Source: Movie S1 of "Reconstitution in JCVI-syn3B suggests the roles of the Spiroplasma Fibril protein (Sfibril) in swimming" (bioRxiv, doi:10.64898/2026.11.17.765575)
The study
The authors express cytoskeletal proteins of the helical, wall-less bacterium Spiroplasma eriocheiris in the minimal synthetic bacterium JCVI-syn3B (syn3), and examine what Fibril protein (Sfibril) does, alone or with the actin-superfamily proteins SMreB4 and SMreB5.

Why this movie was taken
It belongs to the osmotic shift test. Five phase-contrast panels, left to right: syn3 (no added protein), syn3 with Sfibril, syn3 with SMreB4 and SMreB5 (SMreB45), syn3 with all three (SMreB45F), and Spiroplasma. No fluorescent marker. Cells stuck to glass in a flow chamber are in iso-osmotic buffer (about 310 mOsm/kg), then pure water (0 mOsm/kg), then the buffer again (recovery); a label names the phase. Each condition lasted 300 s, with the first 40 s analysed; the printed clock (0 to 119.80 s) probably runs over three joined 40 s segments, so is not continuous real time. Filmed at 30 frames per second. Scale bar 5 µm.

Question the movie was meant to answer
What happens to the shape and length of the cells during each phase, and does it differ between the strains?

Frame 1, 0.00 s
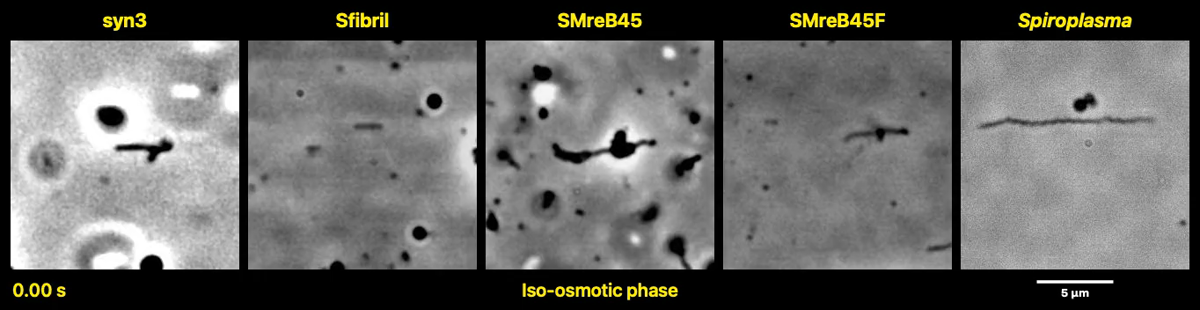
These are wall-less bacteria, so each cell is cytoplasm held by a single membrane, with no peptidoglycan to resist turgor or fix its shape. In Spiroplasma, an internal ribbon of Fibril and MreB proteins is known to run along the cell and hold it as a helix, and changes in helicity drive swimming. Syn3, a minimal cell derived from Mycoplasma mycoides, naturally lacks these proteins, so adding them tests what each contributes. In pure water, water should rush in down the osmotic gradient. An elongated cell has spare membrane area and can take up volume by rounding before the membrane is stretched to lysis, unless an internal scaffold resists that change. Returning to buffer then asks whether the shape is remembered.

At iso-osmolarity all five focal cells are elongated. Spiroplasma is a thin, gently wavy filament about 11 µm long, consistent with a shallow or stretched helix. The Sfibril cell is a short, slender rod just under 2 µm long. Syn3 is a filament of 3 to 4 µm with a forked end, so elongation alone does not require the added proteins. The SMreB45 cell, about 6.5 µm long, has thick bodies joined by narrow necks, while SMreB45F is thinner, with a knob; either could include attached neighbours.

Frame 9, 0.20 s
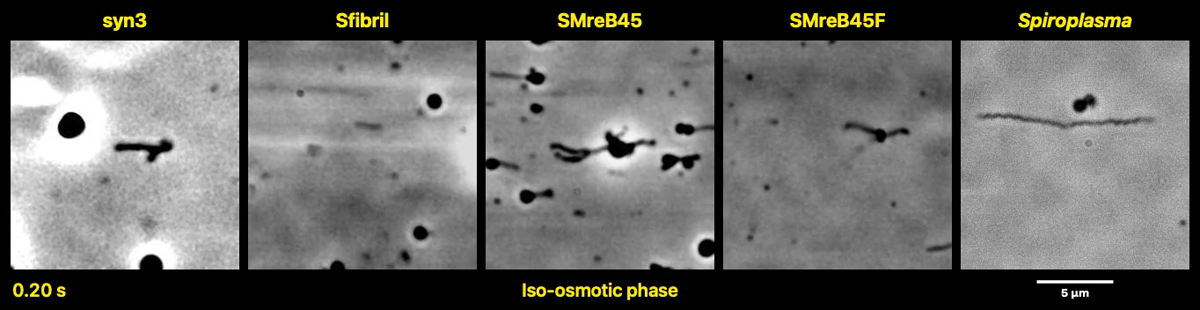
The cells are still at iso-osmolarity, so their changes over these 0.2 s are bending and flexing rather than swelling. Spiroplasma keeps its length and fine waviness but now bends into a shallow V with a kink near the middle. In swimming Spiroplasma, kinks mark the boundary between helices of opposite handedness and travel along the body. One pair of frames cannot show whether this kink is of that kind or a passive bend.

The SMreB45F cell also flexes, one arm arching to the other side of its central knob. That could be active, or simply a flexible body pushed by flow or thermal motion. Flow is plausible: streaks cross the Sfibril field, and several tailed SMreB45 neighbours lie along the same axis. The thick arm of the focal SMreB45 cell now resolves into two strands side by side, so the earlier "thick body" was partly two overlapping processes. The syn3 filament and its fork hold their shape, a rigid-looking baseline probably due to adhesion to the glass.

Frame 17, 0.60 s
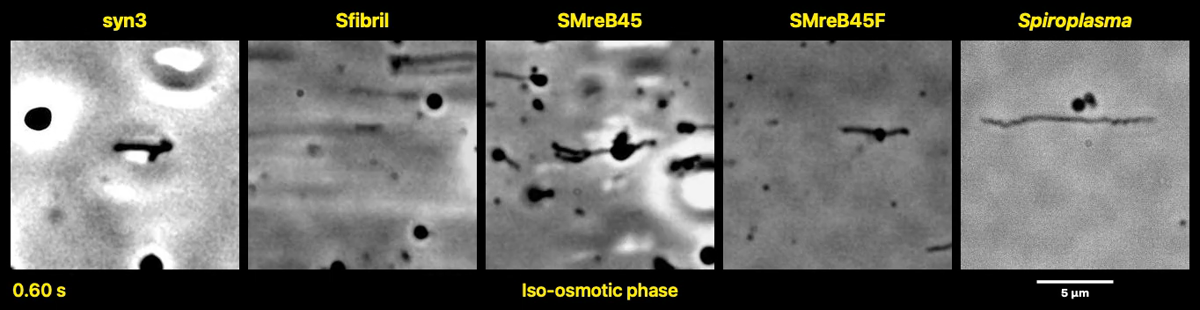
Spiroplasma keeps bending at iso-osmolarity without changing length. Its bend moves from mid-body to near its free end by 0.40 s, about 3.6 µm in 0.2 s, then hardly shifts. That is near 18 µm/s, about twice the 8.8 ± 2.8 µm/s reported for helix movement along swimming Spiroplasma (PMC9710875), and it runs toward the downstream end. A ripple swept along a flexible, tethered body by flow therefore fits at least as well as a kink driven by the internal ribbon; at this sampling the second bend could also be a new one.

The syn3 filament and its fork stay fixed while a round neighbour drifts past steadily at 5 to 6 µm/s without changing size, supporting both flow and firm adhesion of the filament. The SMreB45F arm straightens from its arch without returning to its first bend, and the projection on the SMreB45 body changes outline as tethered neighbours swing; both could be passive flexing. The Sfibril rod holds its shape. No cell visibly swells.

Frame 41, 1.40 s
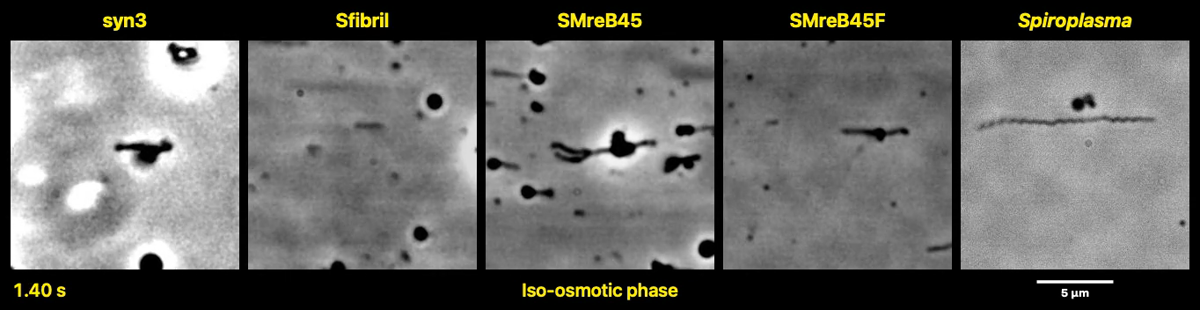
Spiroplasma keeps flexing at iso-osmolarity, alternating between bent and nearly straight. After the bend near its free end at 0.60 s, a shallow one appears at mid-body by 0.80 s, has gone by 1.00 s, and the free end dips again at 1.40 s. Only the downstream part moves; the upstream 2 to 3 µm stays put and the cell makes no net progress, as expected if it is tethered there to the glass. The fine helical waves persist throughout, so the bends come and go on an intact helix. Bends that form, vanish and reappear do not trace one kink running along the body. They fit flow-driven fluttering of a tethered filament, several short-lived kinks from the internal ribbon, or both.

The syn3 filament has not swollen: a round cell drifts in along the flow and overlaps its fork at 1.40 s, and whether it attaches is unclear. The paired SMreB45 strands close and reopen like loose, flexible processes, while the Sfibril and SMreB45F cells hold their shape.

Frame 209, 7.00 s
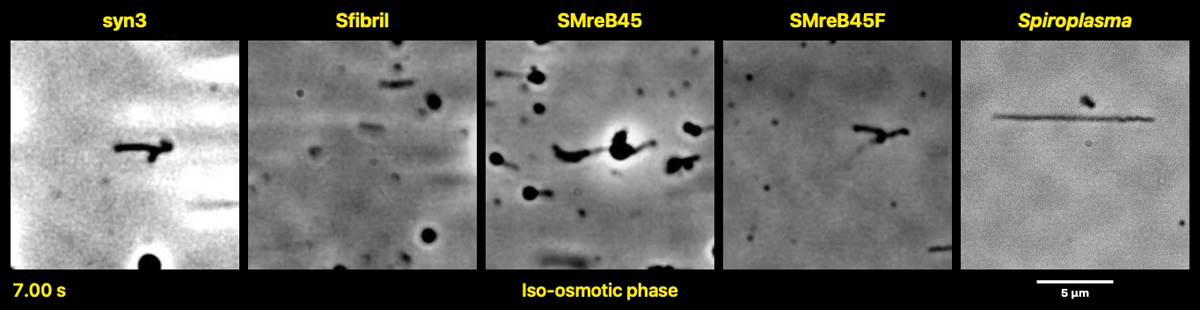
Spiroplasma shortens while still at iso-osmolarity, from about 11.5 to 10.5 µm. Its length holds until about 5 s; then its free, downstream end draws in over the next two seconds while the other stays put, as if anchored. The body ends up straighter and its fine waves are harder to see. A tighter helix would shorten the cell this way without loss of volume, so the internal ribbon may be changing pitch, but a fall in flow drag would also let a stretched helix recoil, and the free end could have tilted out of focus. Either way, later osmotic length changes must exceed this baseline variation.

The SMreB45F "knob" now looks like a side branch: a process shows at the junction by 5 s and is shorter again by 7 s, while one main arm tilts away from it. The faint thread trailing beyond it is not new; it has been there since 0.20 s and keeps its place on the glass. The SMreB45 strands close together by 5 s and stay closed, probably passively.

The round cell overlapping the syn3 fork has gone by 2.20 s, so it did not stay attached. Syn3 and the Sfibril rod keep their shapes.

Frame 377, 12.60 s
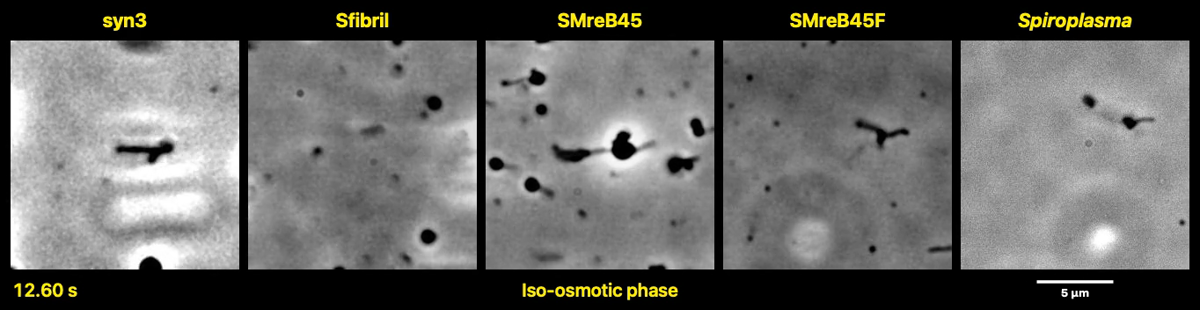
Spiroplasma collapses abruptly, although the buffer is still iso-osmotic. Between 7.60 and 8.00 s its visible span falls from about 10 to 4.5 µm, and a dark ball about 1 µm wide appears at the anchored end. The free part has probably snapped back and folded or coiled there, far too fast for osmotic swelling; a passing cell caught on the filament could look similar. From about 10 s the ball sits 1 to 1.5 µm in from the tip, leaving a thin straight stub beyond it. The remaining arm trails downstream as a coarse, tighter-looking zigzag, so the helix is still there; it keeps about 4 to 5 µm, then fades to a faint tail by 12.60 s as it leaves focus. Whether the ribbon pulled the cell in or a stretched helix recoiled when a hold on the glass gave way is unclear, and the earlier shortening may have been its start.

The SMreB45 strands separate again before closing by 12.60 s, so they had not closed for good. Syn3, Sfibril and SMreB45F largely keep their shapes.

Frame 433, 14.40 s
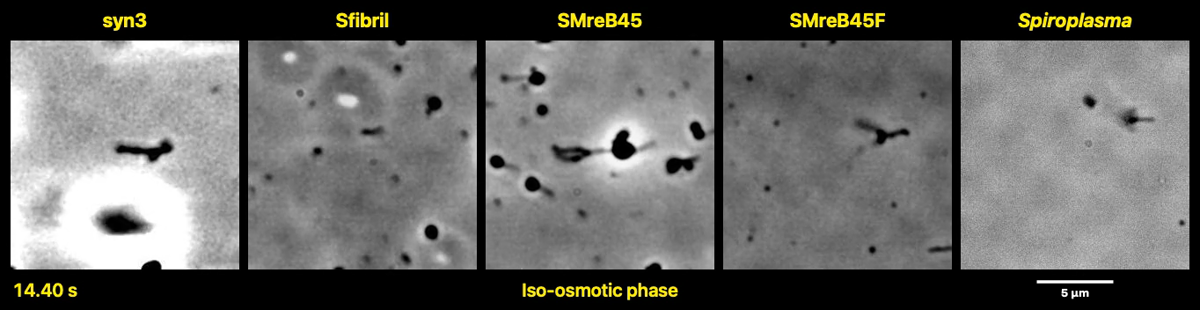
Spiroplasma remains collapsed near its anchored end, still in iso-osmotic buffer, while its free part keeps sweeping. The stub and dark tangle stay in place, but the faint arm points to one side at 13.20 s, nearly vanishes at 13.40 s, lies on the other side by 14.00 s, and blurs again at 14.40 s. Flow streaks have largely gone from its field since about 12 s, so strong flow no longer explains the sweeping. Ribbon activity becomes likelier: in other work the free part of a partly stuck Spiroplasma rotates with reversals as its helicity switches (PMC9710875). Thermal motion of a loose arm remains possible. The dark body about 2 µm away has been there since the start, so it is a separate attached cell.

The Sfibril rod also seems held at only one point: it shrinks nearly to a dot at 13.80 s and is a rod again by 14.00 s. That is too quick and reversible for growth or swelling. It begins tilting as flow in its own field falls, as expected once drag stops aligning it, and this will add scatter to its measured length.

The SMreB45 strands reopen, and one SMreB45F arm blurs, probably moving out of focus. Syn3 stays fixed, but its side prong broadens into a wedge by 14.40 s; its brief thinning at 13.20 s is a passing object's halo.

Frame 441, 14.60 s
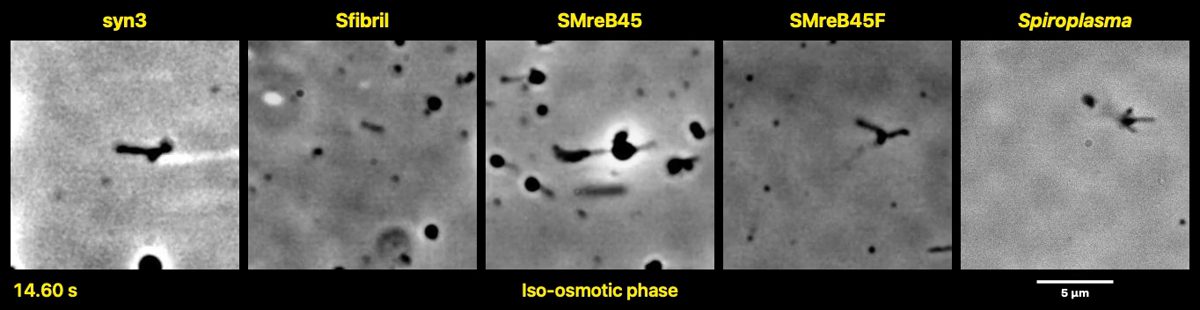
The iso-osmotic cells move according to how they are held rather than by swelling. In the syn3 and SMreB45 fields flow is still fast: a large object leaves the syn3 field, which probably requires more than 40 µm/s, and a passing streak about 3.5 µm long appears beside the SMreB45 cell. The syn3 filament stays put throughout, so it is firmly stuck.

Flow has already weakened in the Sfibril and Spiroplasma fields, and there the loosely held cells now turn freely. The Sfibril rod swings to a new angle and fades, which supports a single attachment point. Spiroplasma's stub persists, but two short prongs stick out of its tangle, as expected of a folded body with loops or ends projecting rather than a smooth swelling. Its faint longer arm is out of focus. With little flow to push it, ribbon activity or thermal motion could do this.

The SMreB45 strands close again, and the blurred SMreB45F arm returns to focus at its former length, so it had not shrunk.

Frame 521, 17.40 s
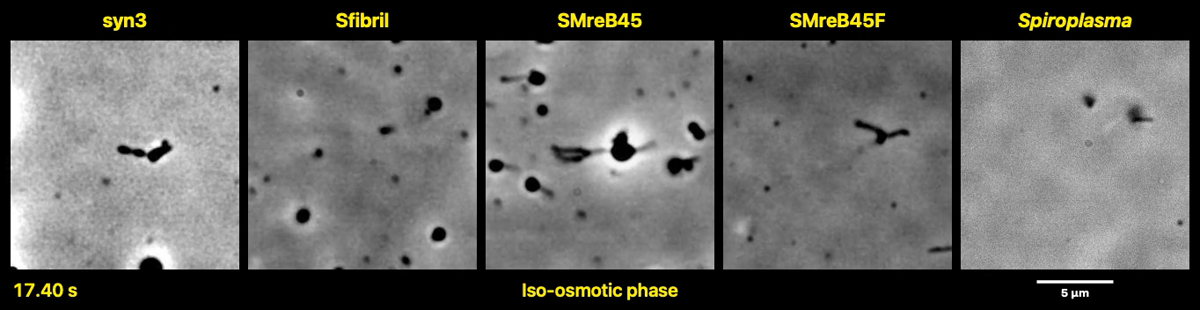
The syn3 filament begins to bead while the buffer is still labelled iso-osmotic. Its fairly even arm narrows at two places by about 15.6 s, and by 16.8 s it is a chain of two small swellings joined by thin necks to the thicker forked part. Ends and overall length barely change, so cytoplasm has probably redistributed along a tube fixed to the glass. This resembles pearling, in which membrane tension makes an unsupported tube unstable; two seconds is too fast for growth and division. Flow drag, adhesion or a small osmotic change could raise tension, and a slight focus shift may sharpen the necks. The earlier "rigid-looking" reading therefore holds for its attachment, not its shape.

The Sfibril rod stays unbeaded but swings through several angles and again foreshortens to a dot at 16.8 s, supporting a pivot. Spiroplasma's stub disappears at 16.4 s and returns, so even its anchored region moves. SMreB45 strands still open and close; SMreB45F's main arms hold.

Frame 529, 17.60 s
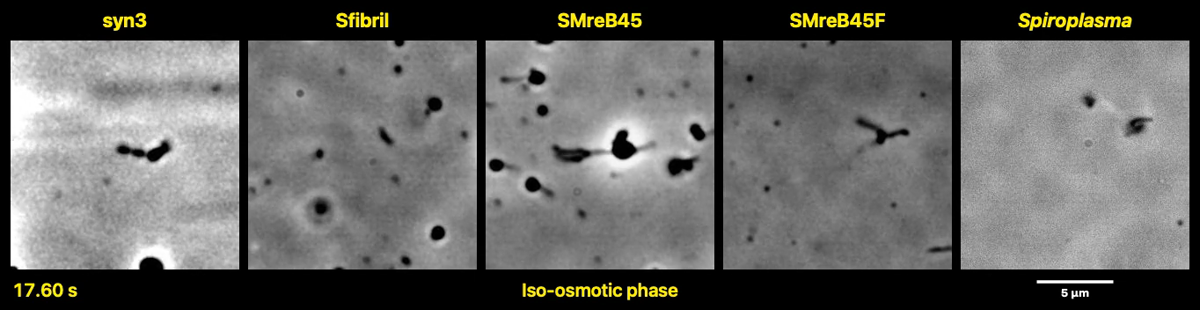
Beading in the syn3 filament persists: both swellings and their narrow necks keep their size and spacing even as a fast object smears past in the flow above. The beads have now lasted about two seconds, so they are not a passing optical effect, although 0.2 s more says little about their stability. Only the fork changes: its two short prongs merge into one blurred, blunt tip, probably because one prong tilted or was pulled against the other. The notch is too small to claim that they fused.

The Sfibril rod swings to a new angle and shows more of its length, again a pivot rather than growth. A round neighbour shifts about 1.2 µm and gains a defocus ring, so it has probably lifted off the glass and is being carried along.

Spiroplasma's anchored region changes from a thickening with a straight stub to a small, oblique hook. That fits a folded or coiled body better than a fixed swelling. SMreB45 strands close again, and the SMreB45F side branch returns to view.

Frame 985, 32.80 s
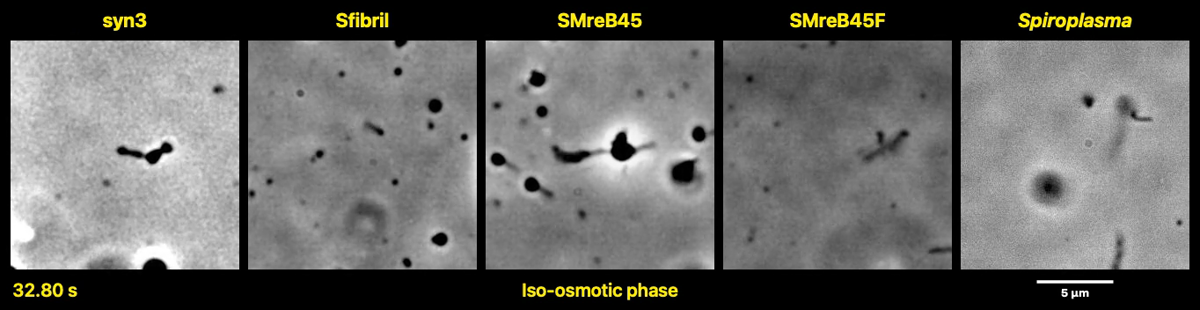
Flow slackens in the remaining fields, and the tethered cells swing free while still in iso-osmotic buffer. The SMreB45F cell shows this best. Its body turns about the far tip of one arm, not about its knob, and at 24.0 s it swings clear, leaving the knob behind as a small dark piece fixed to the glass with the faint thread beyond it. Body and piece overlap again at times and part again later. The "side branch" is therefore probably a separate stuck cell or fragment that the body lies across, although an unseen tether is possible. The body itself keeps about 3.5 to 4 µm.

The syn3 beading changes rather than stopping: the neck between its two small swellings widens by 25 s, while the former fork draws out into a rounded terminal knob on a narrowing neck. Cytoplasm probably keeps redistributing along a stuck tube as membrane tension changes.

Spiroplasma keeps a thin stub at its anchor, while its blurred free arm extends about 4 µm one way at 20.2 s and roughly the opposite way by 32.8 s. A body drifting beside it moves only about 1 µm/s, so flow alone is unlikely to swing the arm; ribbon activity or thermal motion may. The Sfibril rod still pivots, and SMreB45 strands reopen and close.

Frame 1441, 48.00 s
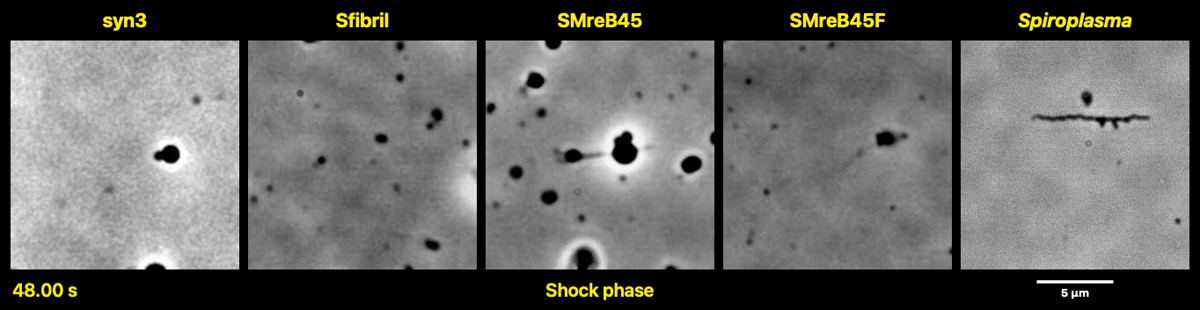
Water entering the cells is now rounding all four syn3-based strains, starting about 4 to 5 s after the printed switch. They are still elongated at 43 s, so the delay is probably solution exchange. The Sfibril rod shortens in place from about 1.8 µm at 43 s to a plump oval near 1.1 µm by 46 s, growing wider as it does, so this is rounding rather than tilt. Syn3 beads again at 45 s, then drains its thin arm into the main body; by 48 s it is a sphere with a small bud, about 1.7 µm long instead of 3.7 µm. SMreB45F compacts from 44.6 s. The paired SMreB45 strands gather into a round body on a thin neck, and tailed neighbours absorb their tails. The focal bodies stay dark, consistent with spare membrane accommodating water, but one rounded SMreB45 neighbour loses its halo at about 48 s and may be leaking.

Spiroplasma's arm still sweeps until 45.8 s. At 46 s it is suddenly laid out downstream as a finely waved filament, probably aligned by the incoming flow. It reaches about 8.5 µm at 47 s, then shortens to about 7.7 µm by 48 s. Short side processes about 1 µm long flip from side to side where the tangle had been; they are probably loops or branches left from the folding rather than blebs raised by swelling. Its native scaffold may slow rounding; all three proteins in SMreB45F do not prevent it.

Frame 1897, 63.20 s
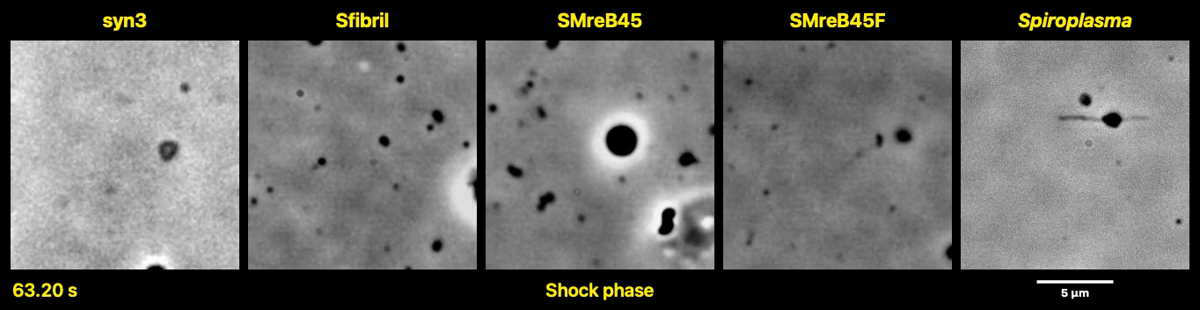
Water entry now takes the cells to different ends. Syn3 absorbs its bud into a smooth sphere about 1.4 µm wide by 50.6 s, then bursts between 51.2 and 51.4 s: its halo and dark contrast drop in a single step, and a paler, larger shell open on one side jumps about 0.7 µm. It has almost certainly lysed, its spare membrane used up. The shell crumples, then becomes a small ring by 63 s. In the SMreB45 field at least three rounded neighbours lose their halos just as sharply between about 48 and 51 s and shrink to irregular dark remnants, so many of these cells probably lysed too.

The focal SMreB45 cell outlasts them. A lobe on its body merges by 52 s, its tethered bead is drawn in and absorbed by 55.6 s, and the dark sphere about 2 µm wide still enlarges slowly. SMreB45F gathers by 54 s into a round body near the tip it pivots on, apart from the small fixed piece. Sfibril remains a dark, slightly oval body.

In Spiroplasma the side processes are swallowed into one swelling by 50.6 s, at the old tangle. The downstream end retracts, shortening the filament from about 7.7 to 6 µm; its arms thin and lose visible waves. Cytoplasm probably drains into the bulge. The axis stays straight and no longer swings, because the ribbon stiffens it or because both ends now hold to the glass.

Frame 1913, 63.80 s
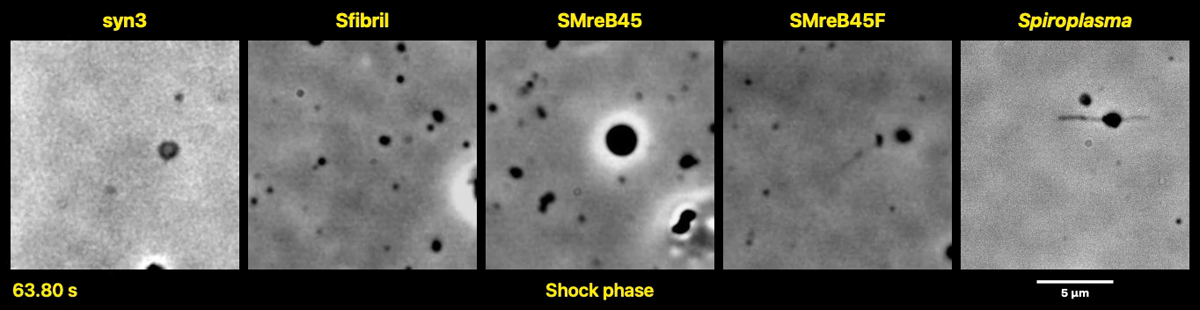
Swelling has largely paused: no focal cell visibly enlarges or loses more contrast over these 0.6 s. The SMreB45 sphere stays about 2 µm wide and dark, and Spiroplasma keeps its single bulge between thin, straight arms, still about 6 µm overall. Spiroplasma's steadiness suggests that its internal ribbon, membrane or attachment to the glass holds this partly collapsed shape, at least briefly. The syn3 remnant stays put as a large object crosses in roughly 0.2 s, which implies more than 60 µm/s if it is one object, so the torn envelope probably still adheres.

The Sfibril cell alternates between a short oval and a rounder dot as its axis turns. It therefore keeps slight elongation and is not a perfect sphere. In SMreB45F, the faint thread about 3 µm long still trails from the small fixed piece, away from the round body, just as it did in iso-osmotic buffer. It belongs to that stuck piece and was not drawn in by the swelling; whether the added proteins support it is unknown.

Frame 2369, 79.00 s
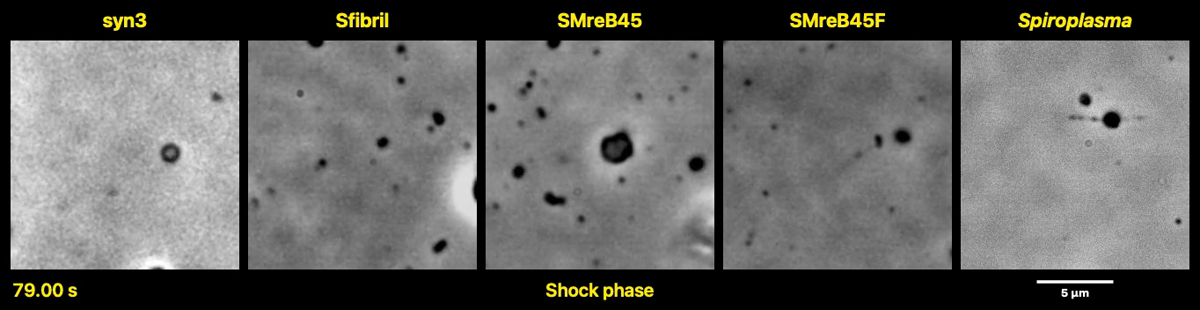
The focal SMreB45 cell now lyses, so its dark sphere was only a delay, not lasting resistance. Between 65.0 and 65.2 s its strong halo collapses, its interior pales, its outline widens from about 2.1 to 2.2 µm and it jumps about half a micrometre, while neighbours keep their contrast; a burst through a membrane tear fits better than a focus change. The envelope becomes dented and lobed by 73.8 s, as expected once turgor is lost. Its thick, dark rim suggests retained material, but whether that includes MreB filaments is unknown. Syn3's remnant settles into a small, regular ring, perhaps a resealed ghost.

Spiroplasma's bulge stays dark and grows by about a tenth in outline area while its thin arms fade into beaded fragments by 79 s, their visible span falling from about 6 to 5 µm. Cytoplasm is probably still draining into the bulge, with membrane pearling along the arms, so the earlier steadiness was temporary; the axis nonetheless remains straight.

SMreB45F keeps its round body, the small fixed piece and its faint thread without visible change. It and the Sfibril cell stay dark, with no sign of lysis.

